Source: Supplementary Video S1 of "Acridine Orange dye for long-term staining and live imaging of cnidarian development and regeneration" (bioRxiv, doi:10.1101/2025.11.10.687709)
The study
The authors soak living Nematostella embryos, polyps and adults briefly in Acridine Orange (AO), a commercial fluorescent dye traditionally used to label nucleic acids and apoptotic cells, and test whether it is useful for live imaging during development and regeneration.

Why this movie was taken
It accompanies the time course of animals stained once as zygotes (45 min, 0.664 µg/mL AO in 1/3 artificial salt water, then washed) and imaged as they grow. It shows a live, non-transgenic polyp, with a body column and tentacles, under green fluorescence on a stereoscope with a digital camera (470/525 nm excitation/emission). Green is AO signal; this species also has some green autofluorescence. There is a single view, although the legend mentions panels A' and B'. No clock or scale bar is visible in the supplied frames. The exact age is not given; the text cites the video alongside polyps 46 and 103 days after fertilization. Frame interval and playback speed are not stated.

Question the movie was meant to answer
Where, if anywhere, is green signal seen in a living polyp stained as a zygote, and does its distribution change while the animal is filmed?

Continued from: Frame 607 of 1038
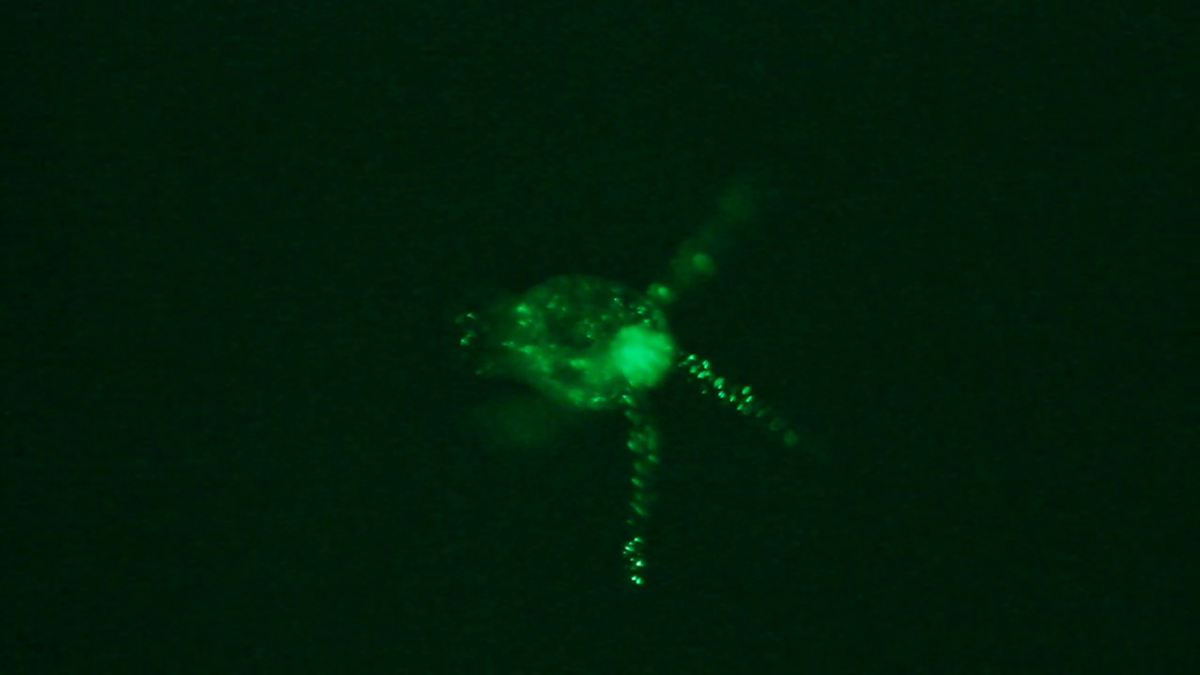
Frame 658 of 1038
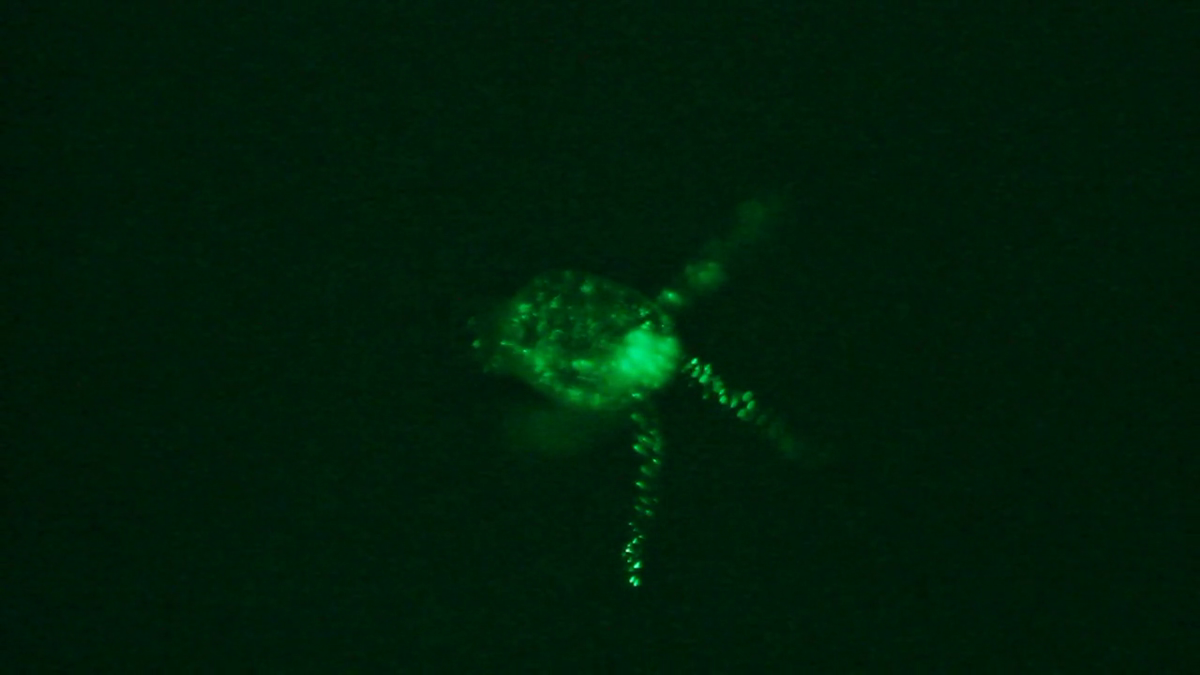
The polyp's column swells further on its free side as the narrowed aboral end becomes a short stub, so the body approaches a barrel shape. Total length hardly changes until the very end, so gut fluid squeezed from the aboral end probably fills the expanding wall, although tilting toward the viewer would also round the outline.

AO-positive points now cover the column more evenly, filling patches that looked empty. Most were probably in the near wall and have come into focus. Their spread over the rounded surface, with some at its edge, favours labelled cells in the wall for this population.

The oral mass broadens from a compact ball into a lobed, streaky patch toward the column, perhaps as the pharynx tilts or shifts, with focus contributing. In the formerly bent tentacle, the body that was moving distally stops and begins to return, while another nearer the tip edges distally. The terminal cluster keeps its order, so stationary and mobile bodies share the tube. The third tentacle's tip and the opposite tentacle's bodies blur, which hides any traffic there.

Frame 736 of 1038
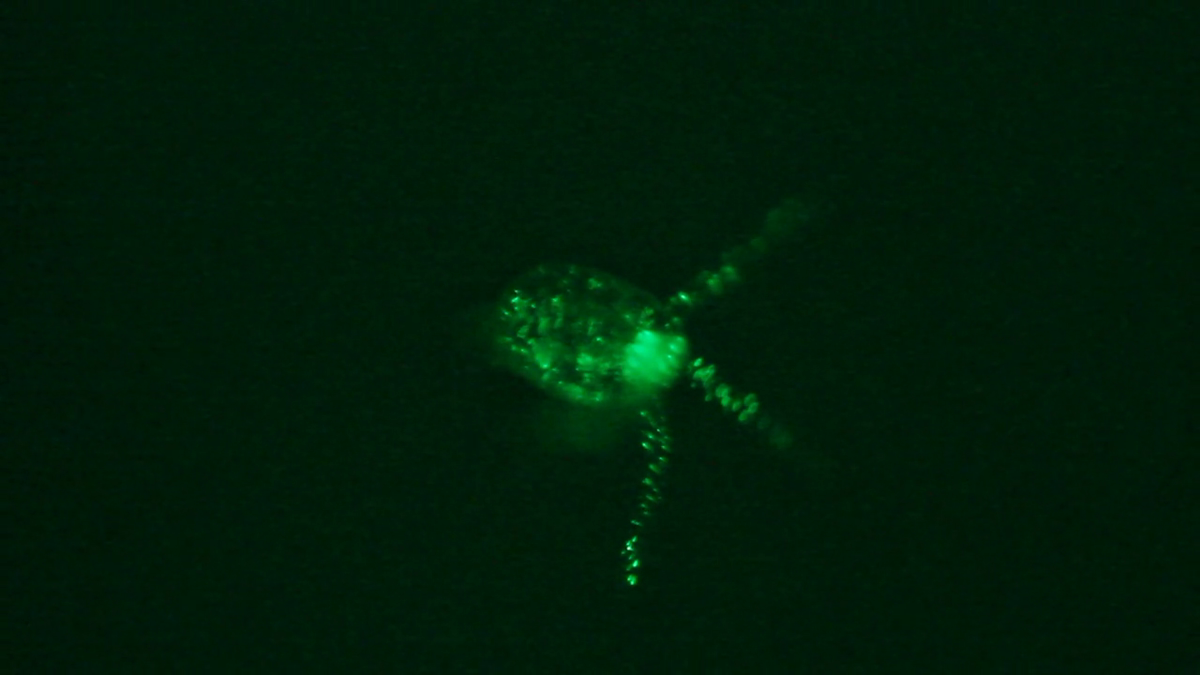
The polyp completes its retraction into an ovoid. The aboral stub fades into the rounded column within the first part of the interval, leaving the column about a fifth shorter than at the start of the movie, and afterwards the outline hardly changes. Longitudinal muscle has probably drawn the base in while gut fluid keeps the wall inflated. Some of the loss may be the stub tilting out of focus, since its points blur before disappearing.

In the formerly bent tentacle, individual AO-positive bodies cross the gap between the terminal cluster and the proximal points. Some travel toward the base while another heads toward the tip, and the rest stay fixed. Opposite movements at the same time exclude simple one-way pumping; counter-currents driven by cilia, or cells crawling independently, could explain them.

Bodies in the aboral half of the column increasingly line up in short bars across the body axis. Wall-held cells could be gathered this way as the shortening wall wrinkles, though focus on a different layer could also reveal them. The oral mass becomes compact again with a crisper edge, so its earlier broadening was probably tilt or focus.

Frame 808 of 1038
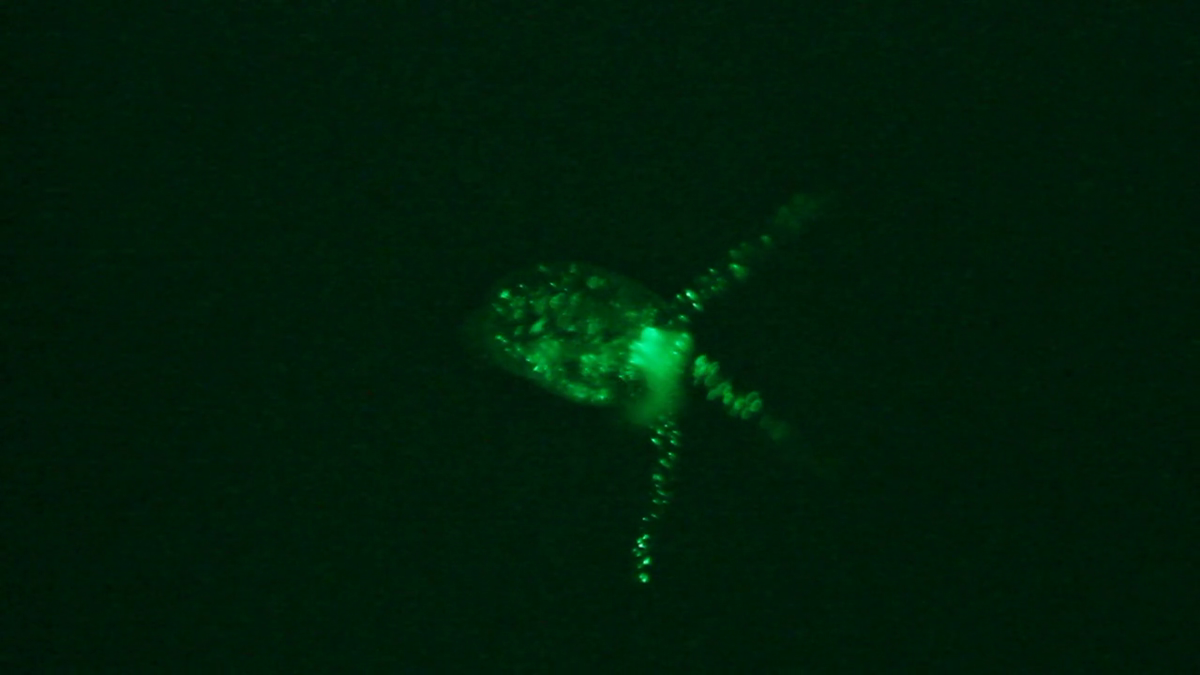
The polyp's fourth tentacle, a blurred haze beside the column, swings orally. It creeps at first, then sweeps to the base of the formerly bent tentacle within about 15 frames near the end of the interval, leaving its old position dark. Longitudinal muscle shortening along one side of its base would produce such a swing. The haze condenses and merges with the oral glow, probably because the tentacle turns end-on or overlaps that mass, so this is not AO spreading from the pharynx.

The opposite tentacle comes back into focus and shows a bright body leaving the mid-length group for the base. It travels steadily to the basal cluster, and a dimmer one follows, while the points on either side stay put. They are probably carried in the lumen or crawling along its lining; a contracting wall would have moved the fixed points too.

The column stays inflated, with a slight aboral taper reappearing, perhaps from mild relaxation or tilt. Its transverse bars give way to irregular patches with little shape change, so focus probably contributed to the bars more than wrinkling did.

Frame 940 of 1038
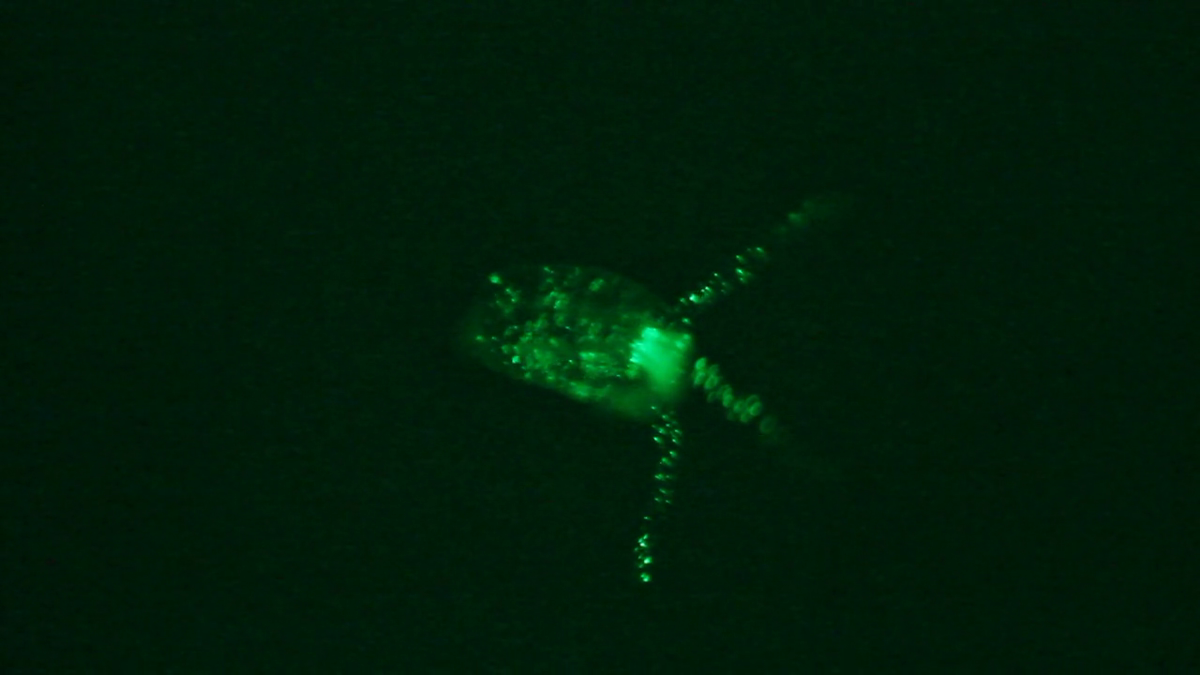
The polyp's retracted column relaxes slightly, its aboral end extending by roughly a tenth and broadening into a blunt shoulder. Longitudinal muscle there has probably eased while gut fluid refills the end, although a small roll could also change the outline. AO-positive bodies at the aboral edge move outward with the wall and spread apart, as wall-held cells would.

Other bodies move independently of it. In the opposite tentacle, the bright body slips past the basal cluster toward the column, pauses near the base, then turns back and passes the same cluster outward. In the column, one body leaves the oral mass's edge and drifts aborally while another, further back, moves orally, among many that stay still. This reversing, two-way movement suits gut contents circulating through column and tentacles, or motile cells.

The glow trailing from the oral mass toward the formerly bent tentacle gradually dims and shifts aborally, ending as a faint patch along the column's oral shoulder. The fourth tentacle is probably swinging back or tilting out of focus. The oral mass stays bright and compact as the glow separates, supporting overlap rather than AO leaving the pharynx.

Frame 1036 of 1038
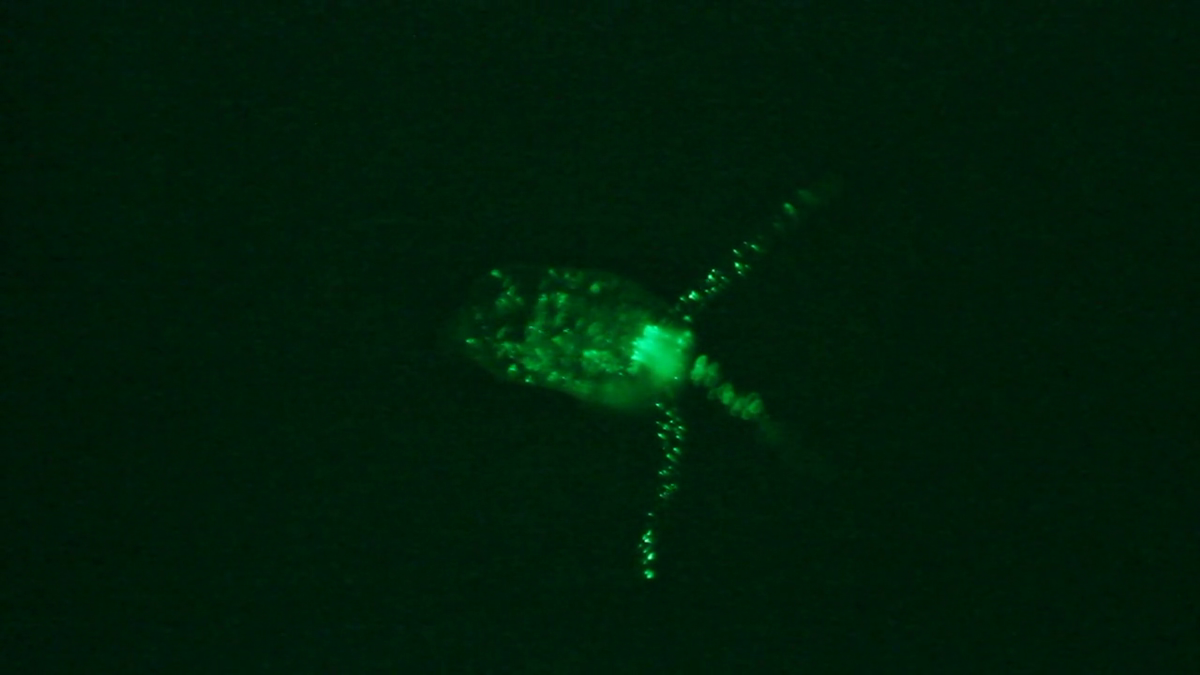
The polyp keeps lengthening its column slowly and has regained most of its starting length. The aboral end creeps outward and tapers, as if longitudinal muscle were easing, though a small roll could contribute. Short transverse bars of AO-positive bodies return as the column lengthens, so my earlier idea that shortening wrinkles create them now looks weak. Focus on a particular wall layer or fold is more likely.

A few bodies are still travelling. In the opposite tentacle, the bright body reaches the mid-length group and then drifts part of the way back. In the column, several move aborally in file past stationary bodies. The third tentacle's rungs blur and the oral mass stays put.

Over the whole movie, signal therefore has two parts. Most lies in the oral region and in fixed points that move with column and tentacle tissue, probably labelled wall cells. A smaller part is mobile, drifting and reversing within column and tentacles and at times passing between them, as loose cells or particles in the gut cavity, or motile cells, would. Cell identity and the autofluorescent share remain unresolved without an unstained control.

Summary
A *Nematostella* polyp is a muscle-walled hydrostat whose gut cavity runs through the column and into hollow tentacles. This four-tentacled animal carries signal in a bright oral mass (probably the pharynx region), in scattered column bodies and in discrete bodies along all four tentacles (frames 1, 385).

The signal-bearing bodies behave in two ways. Most stay fixed relative to their neighbours. A minority travel. Bodies drift aborally through the column early on (frames 1–110), and one enters the bent tentacle from the column (223–286). A similar one leaves that tentacle (433–600). Another in the opposite tentacle moves toward the base, reverses and moves outward past the same stationary cluster (741–970).

The column shortened by about a fifth, reaching an ovoid by frame 697, then regained most of its length by 1036. Between frames 463 and 658 the aboral end narrowed and the oral half swelled at nearly constant length, as a slow circular squeeze would do, although tilt could contribute. The apparent body bulge at frames 169–337 was the fourth tentacle sliding along the column; it later swung orally (frames 793–807). The third swung outward (286–337). Focus changes, especially at 379–433, explain much apparent swelling and fading. Without a clock, real speeds are unknown.

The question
Signal lies in the oral region, column and tentacles, brightest orally and punctate elsewhere. The video legend attributes it to cells of the tentacles and gastrovascular cavity. The overall pattern persists, and total signal stays within roughly 10%, so there is no large loss. Its distribution does change on a small scale: individual bodies move within column and tentacles and cross between them, past neighbours that stay put. Wall deformation and focus cannot explain that. Fixed bodies are probably labelled cells in the tissue. Mobile ones are probably loose cells or particles in the gut cavity, or cells crawling along its lining.

The movie cannot show that all the signal is AO kept since the zygote stage. Unstained *Nematostella* show green autofluorescence concentrated at the oral pole and, in adults, in evenly spaced tentacle rings (PMC2910727), so the oral mass and tentacle rungs are the parts most open to doubt. Age-matched unstained siblings imaged identically would settle this.

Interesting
First, the mobile bodies reverse, and in one tentacle some move toward the tip while others move toward the base (frames 690–740). I am confident of the movement, less so of its cause. Small cellular material is known to move through the tentacle lumen of immature polyps (PMC4877951). Cilia could drive counter-currents, or labelled cells could crawl. Tracer beads in the gut, with fast confocal imaging of a membrane marker, would separate these.

Second, fixed tentacle bodies often sit side by side or in staggered pairs (frames 463, 736, 1036). They could be regularly spaced cells around the wall, or the known autofluorescent rings. I am fairly confident of the pattern but not its cause. Confocal sections with nuclear and lysosomal markers, stained and unstained, would test it.

Third, the column retracted while the three clear tentacles stayed extended (frames 463–736). Tentacle longitudinal muscle is ectodermal while column muscles are gastrodermal (PMC4088927), so separate control is plausible, with displaced gut fluid helping tentacles stay extended. I am moderately sure of the behaviour, unsure of the mechanism. Muscle calcium reporters could test it.

